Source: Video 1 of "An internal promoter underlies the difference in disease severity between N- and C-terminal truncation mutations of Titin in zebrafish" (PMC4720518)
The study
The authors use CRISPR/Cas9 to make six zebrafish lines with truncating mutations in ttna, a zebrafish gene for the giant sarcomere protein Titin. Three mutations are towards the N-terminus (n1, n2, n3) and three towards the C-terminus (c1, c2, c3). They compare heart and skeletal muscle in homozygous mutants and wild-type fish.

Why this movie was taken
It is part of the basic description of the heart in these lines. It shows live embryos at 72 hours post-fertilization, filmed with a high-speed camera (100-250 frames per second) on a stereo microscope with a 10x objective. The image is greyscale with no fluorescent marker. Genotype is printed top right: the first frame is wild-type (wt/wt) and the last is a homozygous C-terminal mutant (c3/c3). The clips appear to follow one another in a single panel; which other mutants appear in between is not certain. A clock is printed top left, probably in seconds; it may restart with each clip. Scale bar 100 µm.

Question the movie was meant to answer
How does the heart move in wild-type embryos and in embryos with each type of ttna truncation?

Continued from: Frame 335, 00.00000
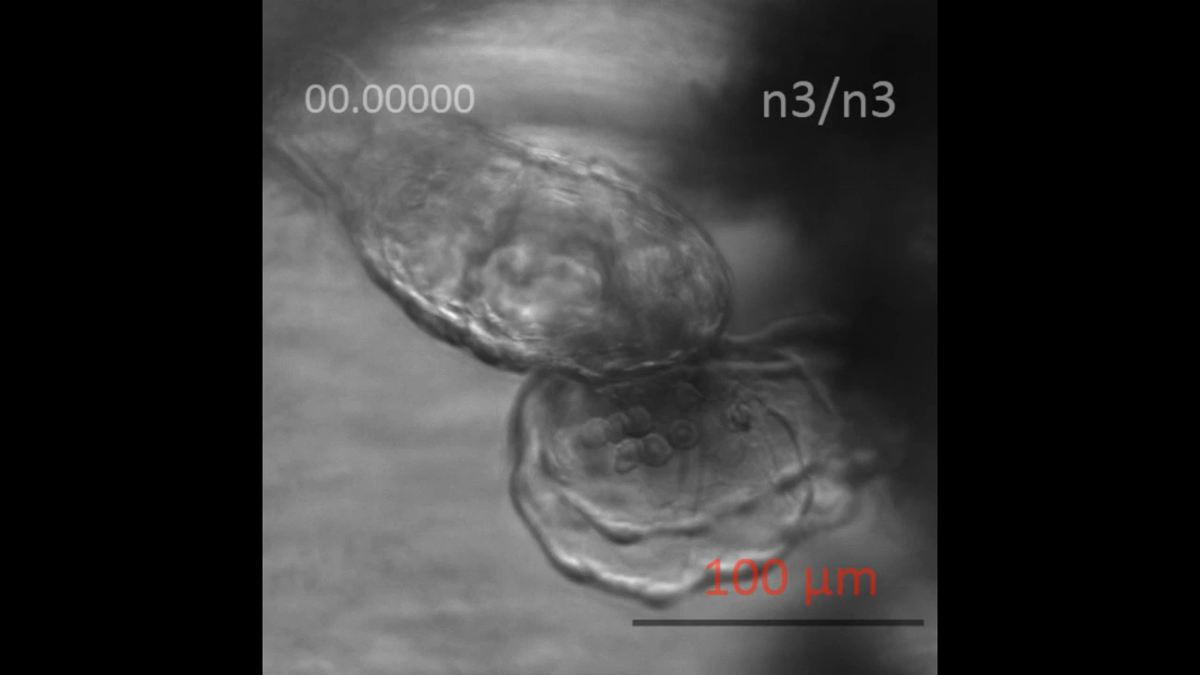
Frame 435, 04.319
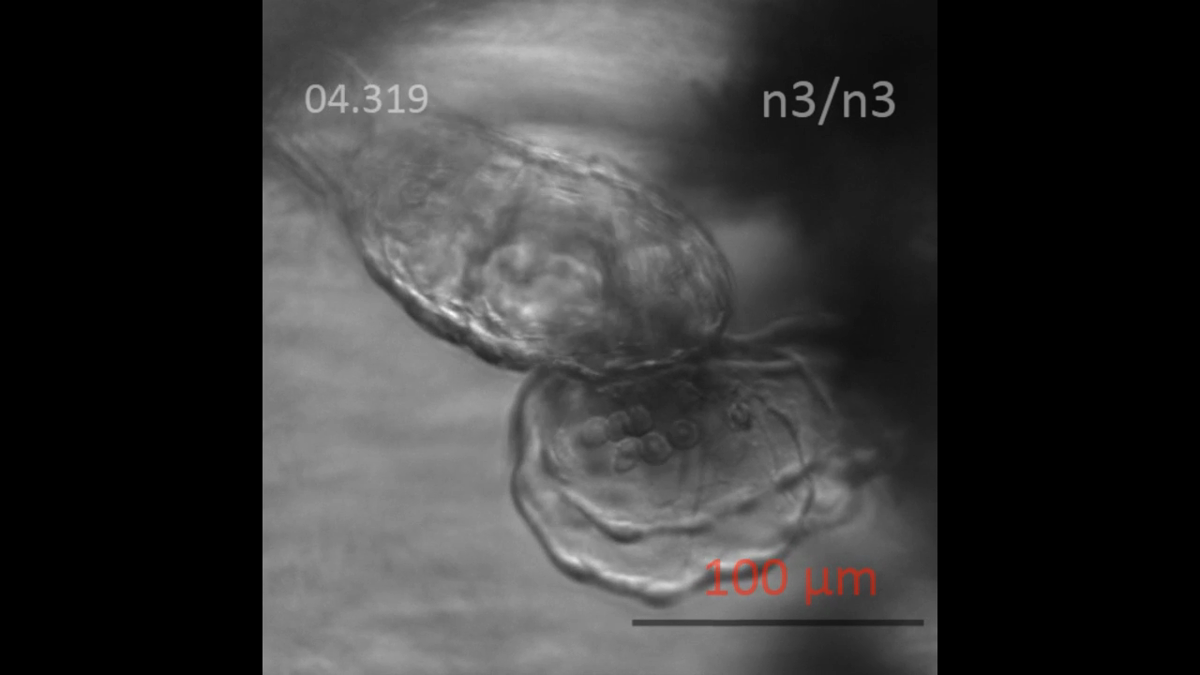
The n3/n3 atrium beats weakly and regularly, without visible circulation. Its free wall bulges outward by about 4 µm, with a sharper notch beside the bulge, at 0.2, 0.8 and 1.4 s and again, variably, at 2.1, 3.3 and 3.9 s, then returns within 0.2 s. The clustered erythrocytes shift by only about 1–1.5 µm, so the wall deforms more than its contents. In n2 the chamber was carried along almost rigidly; this local deformation is better evidence for atrial contraction, probably with one part of the wall shortening and pressing fluid against a slacker part.

The ventricle moves in time with the atrium. At each bulge it swings toward the atrium, by about 3 µm at its broad end and about 1 µm near the outflow, then swings back. Opposite walls travel largely together and its area changes by less than about 1%, so this looks more like a chamber tugged about its outflow attachment than one that squeezes, though a feeble contraction remains possible.

The rhythm is about 1.6 beats a second, or about twice that if beats fall between the moments shown. The same erythrocytes keep their arrangement and none visibly crosses into the ventricle. Early truncation therefore leaves an ineffective ventricle in all three N-terminal animals, making an accident of one line less likely. Failed conduction still cannot be excluded.

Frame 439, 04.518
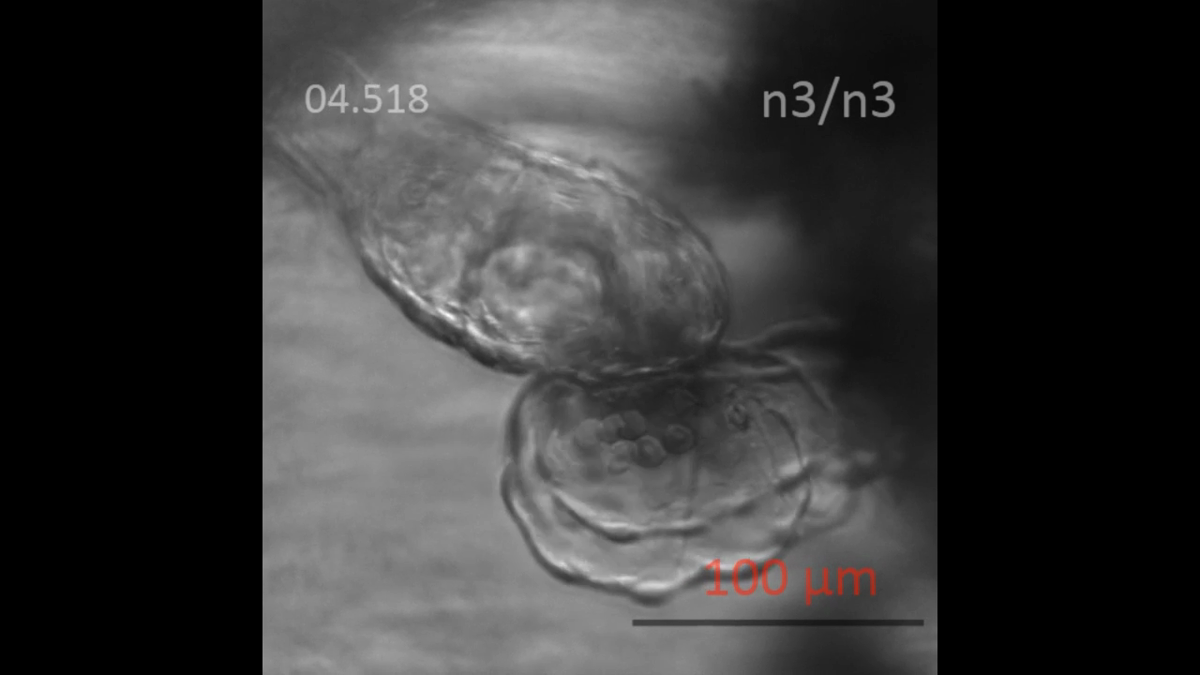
The n3/n3 atrium deforms again within 0.2 s, in another stroke of its regular rhythm. Its free wall bulges out by about 4 µm and the notch above travels with it by about 3 µm, while the wall above the notch and the inflow side move only 1–1.5 µm. This repeats the shape seen earlier in the clip, so it supports weak atrial contraction, probably with one part of the wall shortening and pressing fluid against a slacker part. The erythrocytes and the lower fold of the inner contour travel about 1 µm. None visibly enters the ventricle.

The ventricle swings toward the atrium at the same moment, by about 3 µm at its broad end and about 1 µm near the outflow. Its upper wall moves inward while its lower wall moves outward, so the chamber is displaced more than squeezed. Movement that grows toward the atrial end fits tugging by the attached atrium better than a ventricular beat, but a feeble local contraction cannot be excluded. Either way, no ejection is evident.

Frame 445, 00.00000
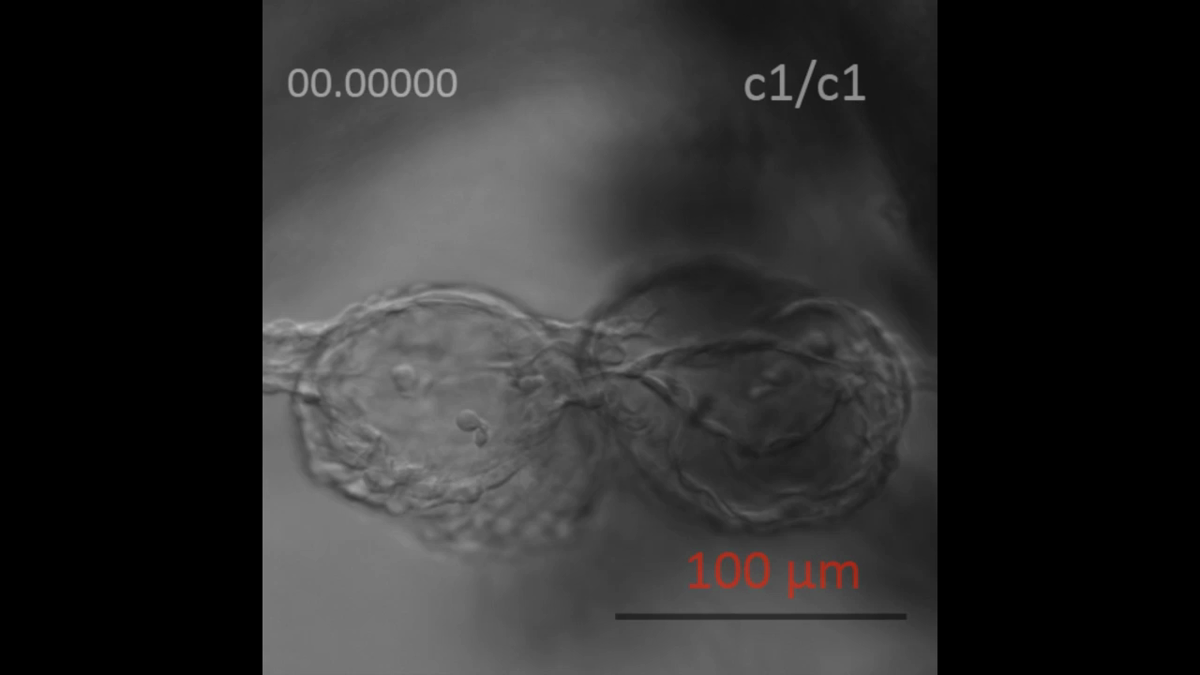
This first C-terminal homozygote, c1/c1, also has the anatomy of a failing heart. Clear fluid surrounds both chambers, consistent with pericardial oedema, and the heart is strung out along one line, closer to n2 than to compact n3. The chamber with a cobbled wall of bulging cells, attached by a stalk that is probably the outflow tract, is probably the ventricle. It holds only a few distinct round cells, perhaps erythrocytes.

Beyond a pinched waist, probably the atrioventricular canal, the presumed atrium contains a collapsed, pouch-like inner contour, probably endocardium. It lies up to about 25 µm from the outer wall but converges toward it near the inflow, as expected of an underfilled lining, perhaps with swollen cardiac jelly around it.

A truncation that could leave the spring therefore does not spare this heart's form. These C-terminal mutations lie in the A-band (PMC7912658), so any truncated protein lacks some or most of the rod that binds thick filaments as well as the M-line end, perhaps leaving those filaments poorly anchored; or little truncated protein survives. One moment cannot show whether it beats, or better or worse than N-terminal hearts.

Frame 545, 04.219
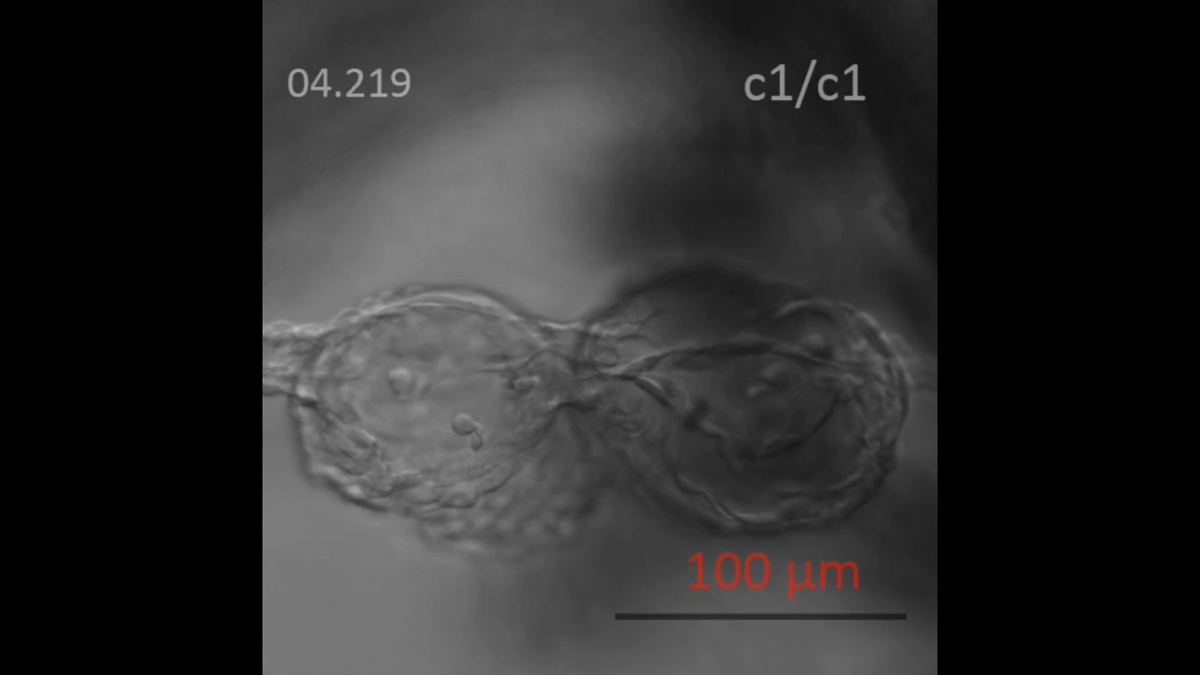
The c1/c1 heart pulses regularly, like the N-terminal mutants, but drives no visible circulation. Near 0.8, 1.4, 2.0, 3.0, 3.6 and 4.2 s the waist, atrial wall and endocardial pouch shift toward the ventricle by roughly 1–2.5 µm, then return within about 0.2 s. The same round cells inside the ventricle slide up to 3 µm toward the outflow on these strokes, come back and are never ejected. The endocardial pouch stays collapsed.

The ventricle is deformed by each stroke. Its upper and lower walls move by 2–3 µm in the same direction, so it tilts without narrowing, while its outflow end moves less than its waist. It shortens slightly along its length, and its area usually falls by about 1%. An atrial push compressing the ventricle through the canal would do this, but so would a feeble ventricular contraction pulling the waist toward the outflow, and the two cannot be told apart here. The rhythm is about 1.8 strokes a second, or about 3 if beats fall between the moments shown.

A truncation expected to spare Titin's spring therefore gives no obvious functional rescue. Ventricular sarcomeres probably cannot shorten the cells usefully, whether because the thick-filament rod and M-line end are missing or because the truncated protein is scarce. Failed conduction also remains possible.

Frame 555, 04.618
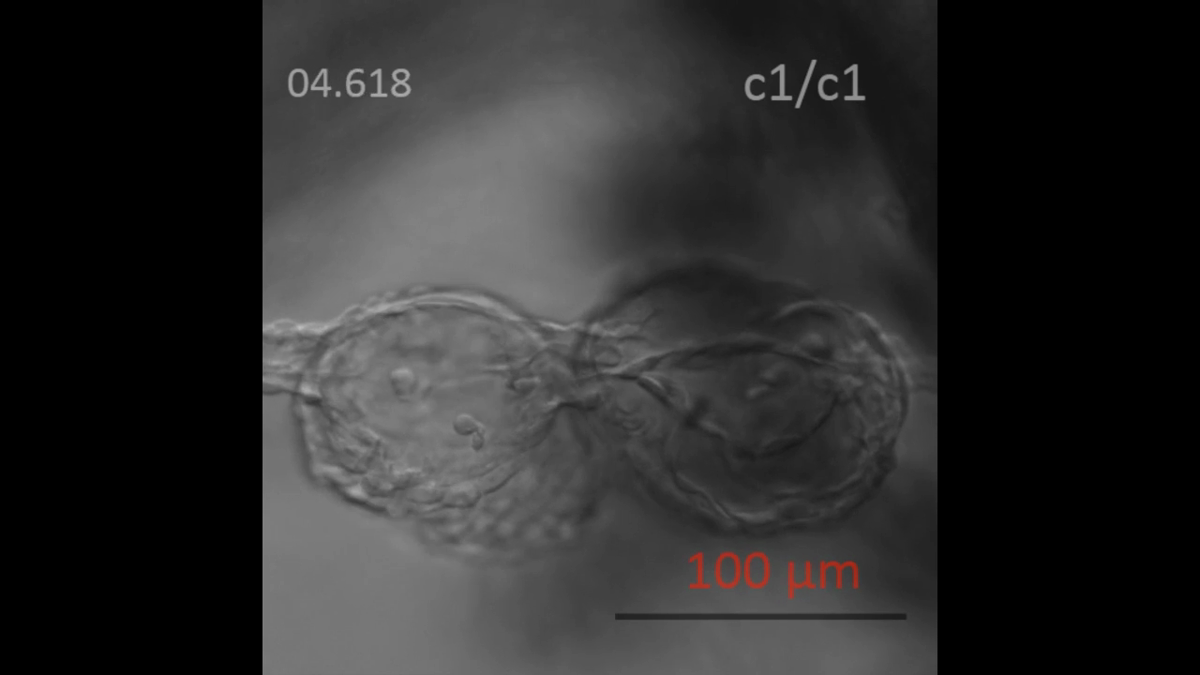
The c1/c1 heart completes one small stroke and starts another without ejecting anything. The round cells in the ventricle, displaced toward the outflow at 4.2 s, slip back about 2 µm toward the atrium by 4.4 s, then move about 1.5 µm toward the outflow again by 4.6 s together with the waist and the inflow-side atrial wall. A return and a new stroke within 0.4 s support a residual rhythm over drift.

The ventricular walls go with the cells by about 1–1.5 µm, and the chamber's area falls by about 1% on the new stroke, while folds and bulging cells along its free wall change shape slightly. Passive compression by the atrium and a feeble ventricular contraction remain equally plausible. The atrial endocardial pouch stays collapsed, and no cell visibly crosses the canal. Any force surviving with this C-terminal truncation is therefore too weak or too poorly coordinated to drive visible circulation, and the movement cannot separate sarcomere failure from impaired conduction.

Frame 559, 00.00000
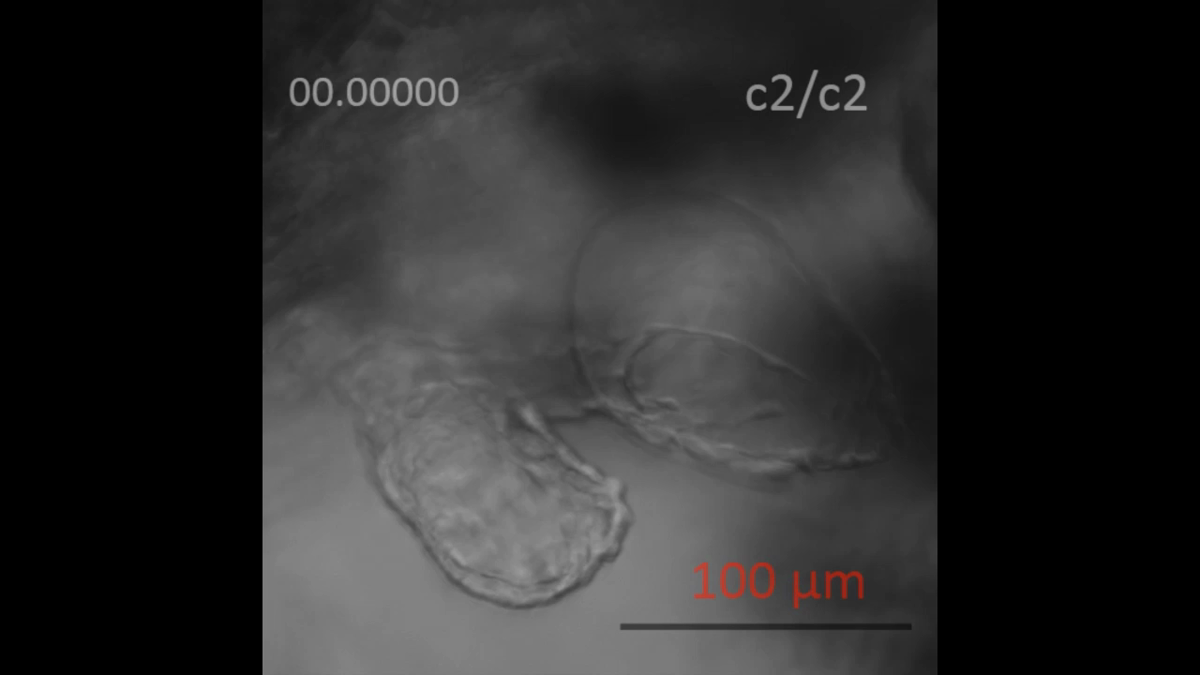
A second C-terminal homozygote, c2/c2, again has the form of an underfilled, failing heart, so the anatomy is not peculiar to c1. The ventricle is probably the thick-walled, blunt pouch whose free end hangs in clear pericardial fluid, consistent with oedema. A thin bridge, probably the atrioventricular canal, leads to a large, smooth-walled atrium. The chambers meet at an angle instead of lying in c1's straight string, so some of the looped form persists. That difference may reflect oedema or orientation more than allele.

The presumed endocardium forms a slack pouch close to one atrial wall but up to about 45 µm from the faint outer contour opposite, the widest gap so far. Swollen cardiac jelly around an empty lining could explain this, if that contour is myocardium and not overlying pericardium. Neither chamber contains obvious erythrocytes, suggesting little blood arrives, though the ventricle's texture could hide some. Whether it beats needs later frames.

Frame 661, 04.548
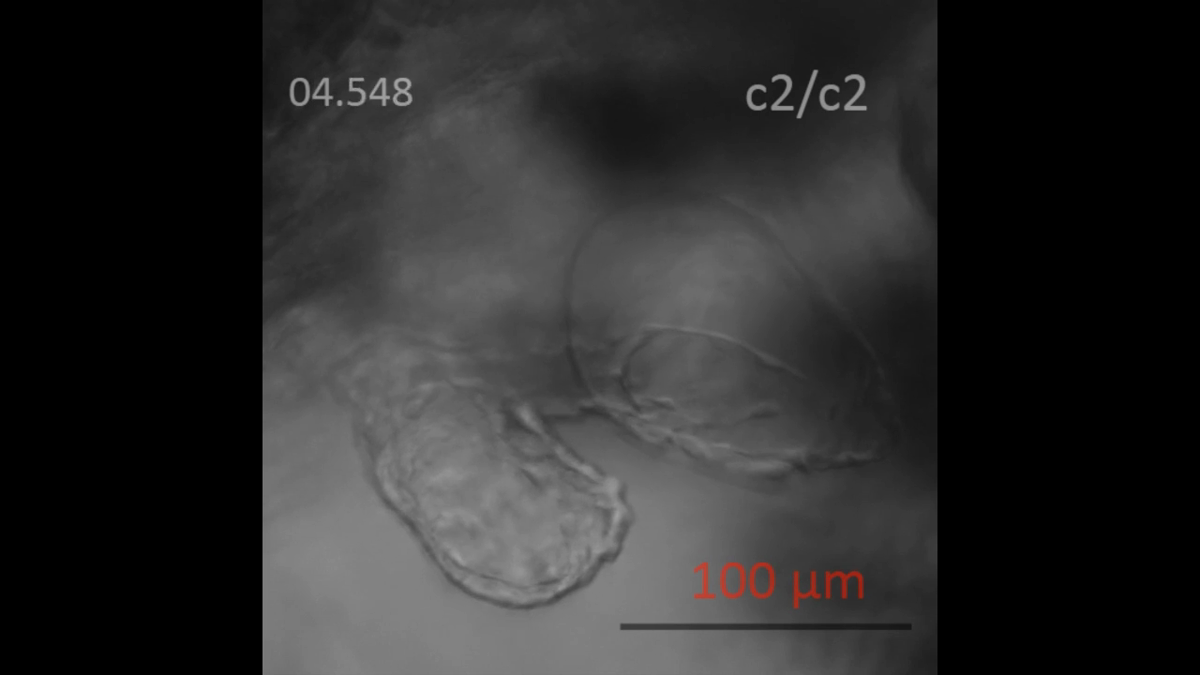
The c2/c2 heart twitches regularly but fails to pump. The canal and adjoining atrial wall jump toward the ventricle by about 1–2 µm at 0.8, 1.2, 2.7, 3.7 and 4.1 s among others, and fall back each time, while the body wall shows only a slow shift of well under 1 µm that the whole heart shares. At the end of this stretch the atrium is in its returned position. The movement repeats about twice a second, close to the wild-type rate, so a pacemaker rhythm probably survives.

The ventricle keeps its blunt form, but its far wall moves in and out by about 1–1.5 µm, roughly a quarter to a third of a cycle, some 0.15 s, after the canal. A chamber simply dragged along should move in step with the atrium. The delay could be slow passive filling, or a very feeble ventricular contraction arriving after the usual pause at the canal; if the latter, conduction is at least partly intact. Area changes by under about half a percent, so any beat is useless as a pump.

The faint outer atrial contour moves with the slack inner pouch, making atrial myocardium likelier than overlying pericardium and strengthening the case for a swollen, jelly-filled gap. The pouch never fills, and no blood visibly crosses the canal. Two C-terminal alleles now resemble the N-terminal ones: a residual rhythm without an effective ventricle. Retaining the coding sequence for Titin's spring is evidently not enough.

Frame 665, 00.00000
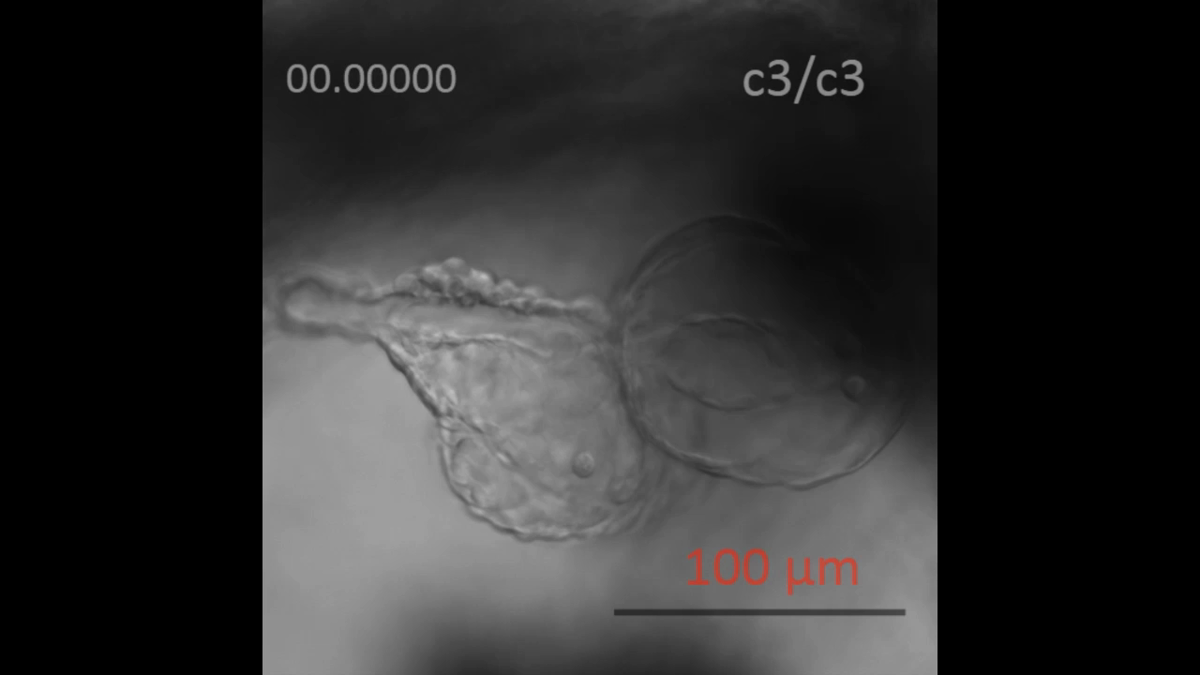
The third C-terminal homozygote, c3/c3, also has an underfilled, failing heart, so this form now recurs in all six truncation lines. Clear pericardial fluid borders both chambers, consistent with oedema. The ventricle, probably the chamber tapering into a narrow outflow stalk, still bulges on one side, so some chamber shaping has occurred. Small rounded cells crowd its opposite wall. They may be bulging or loosening cardiomyocytes, though epicardial precursors settling on the surface are another possibility.

The presumed atrium is ballooned, nearly 100 µm across, yet its slack, lens-shaped inner contour, probably endocardium, lies roughly 25–35 µm inside the outer wall on two sides. Swollen cardiac jelly, more than blood, therefore probably fills much of this chamber. Each chamber shows one obvious round cell of erythrocyte size, suggesting little blood arrives.

Truncating Titin early or late thus gives no clear anatomical distinction in these embryos. Whether c3 retains a useful beat cannot be judged from one moment.

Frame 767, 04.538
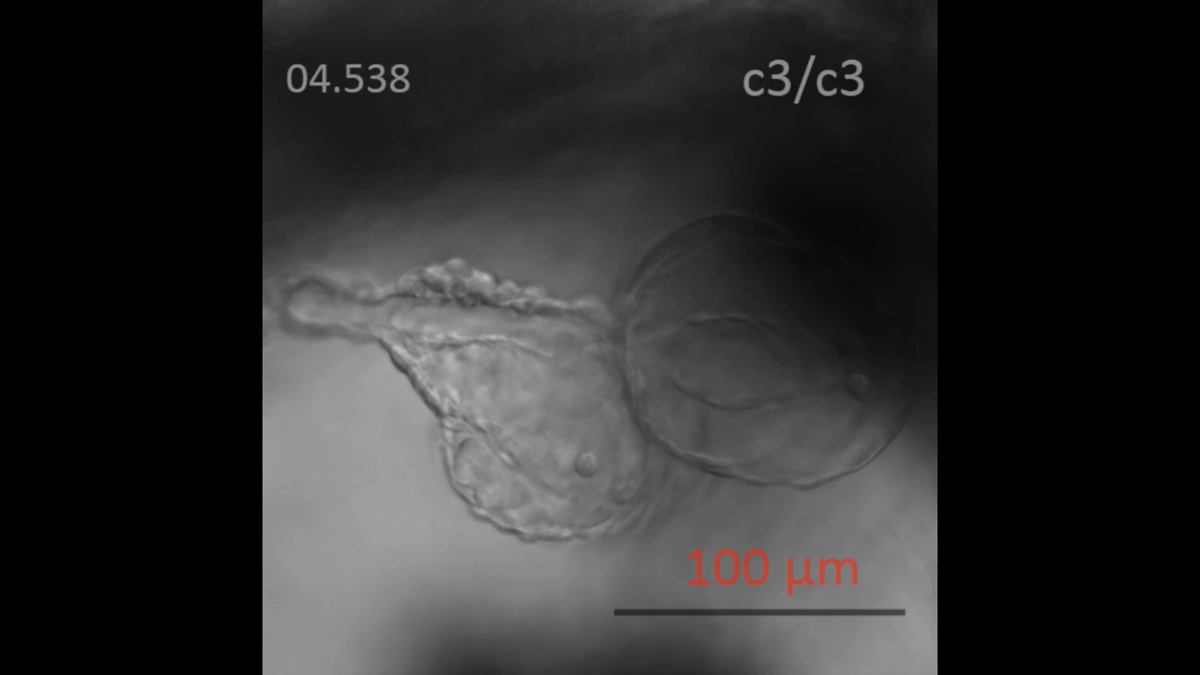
The c3/c3 atrium beats weakly, but no visible circulation results. At 0.4, 0.8, 1.3 and 4.2 s, and more faintly at 1.8 s, its dome and its canal-side and lower walls draw inward together by about 1 µm, its area falls by about 1–1.5%, and its round cell shifts about 1.5 µm away from the canal. Each time it recovers by the next moment shown. Walls converging from several sides are better evidence of true atrial contraction than the rigid rocking in n2. The pulses repeat about twice a second, close to the wild-type rate; they look weak between 2 and 4 s, perhaps only because the moments shown then fall between the extremes of the beat.

The ventricle keeps its outline and folds, and follows in step with the atrium by less than 1 µm, fading to nothing at the outflow stalk. That pattern fits passive tugging through the canal. Its single round cell is never ejected. The small cells crowding its wall keep their arrangement, so they are attached and not passing in a current, though their identity stays open. Beyond these pulses the whole embryo drifts by about 1 µm, outflow and body wall included, so that slow shift says nothing about the heart.

In the animals shown, all six truncations leave the ventricle without a useful beat. Losing the thick-filament rod and M-line end, or having too little truncated protein, probably disables ventricular sarcomeres about as badly as early truncation. Failed conduction is untested here, though heart rate was normal in other ttn.2 truncation lines with weak chambers (PMC12854356).

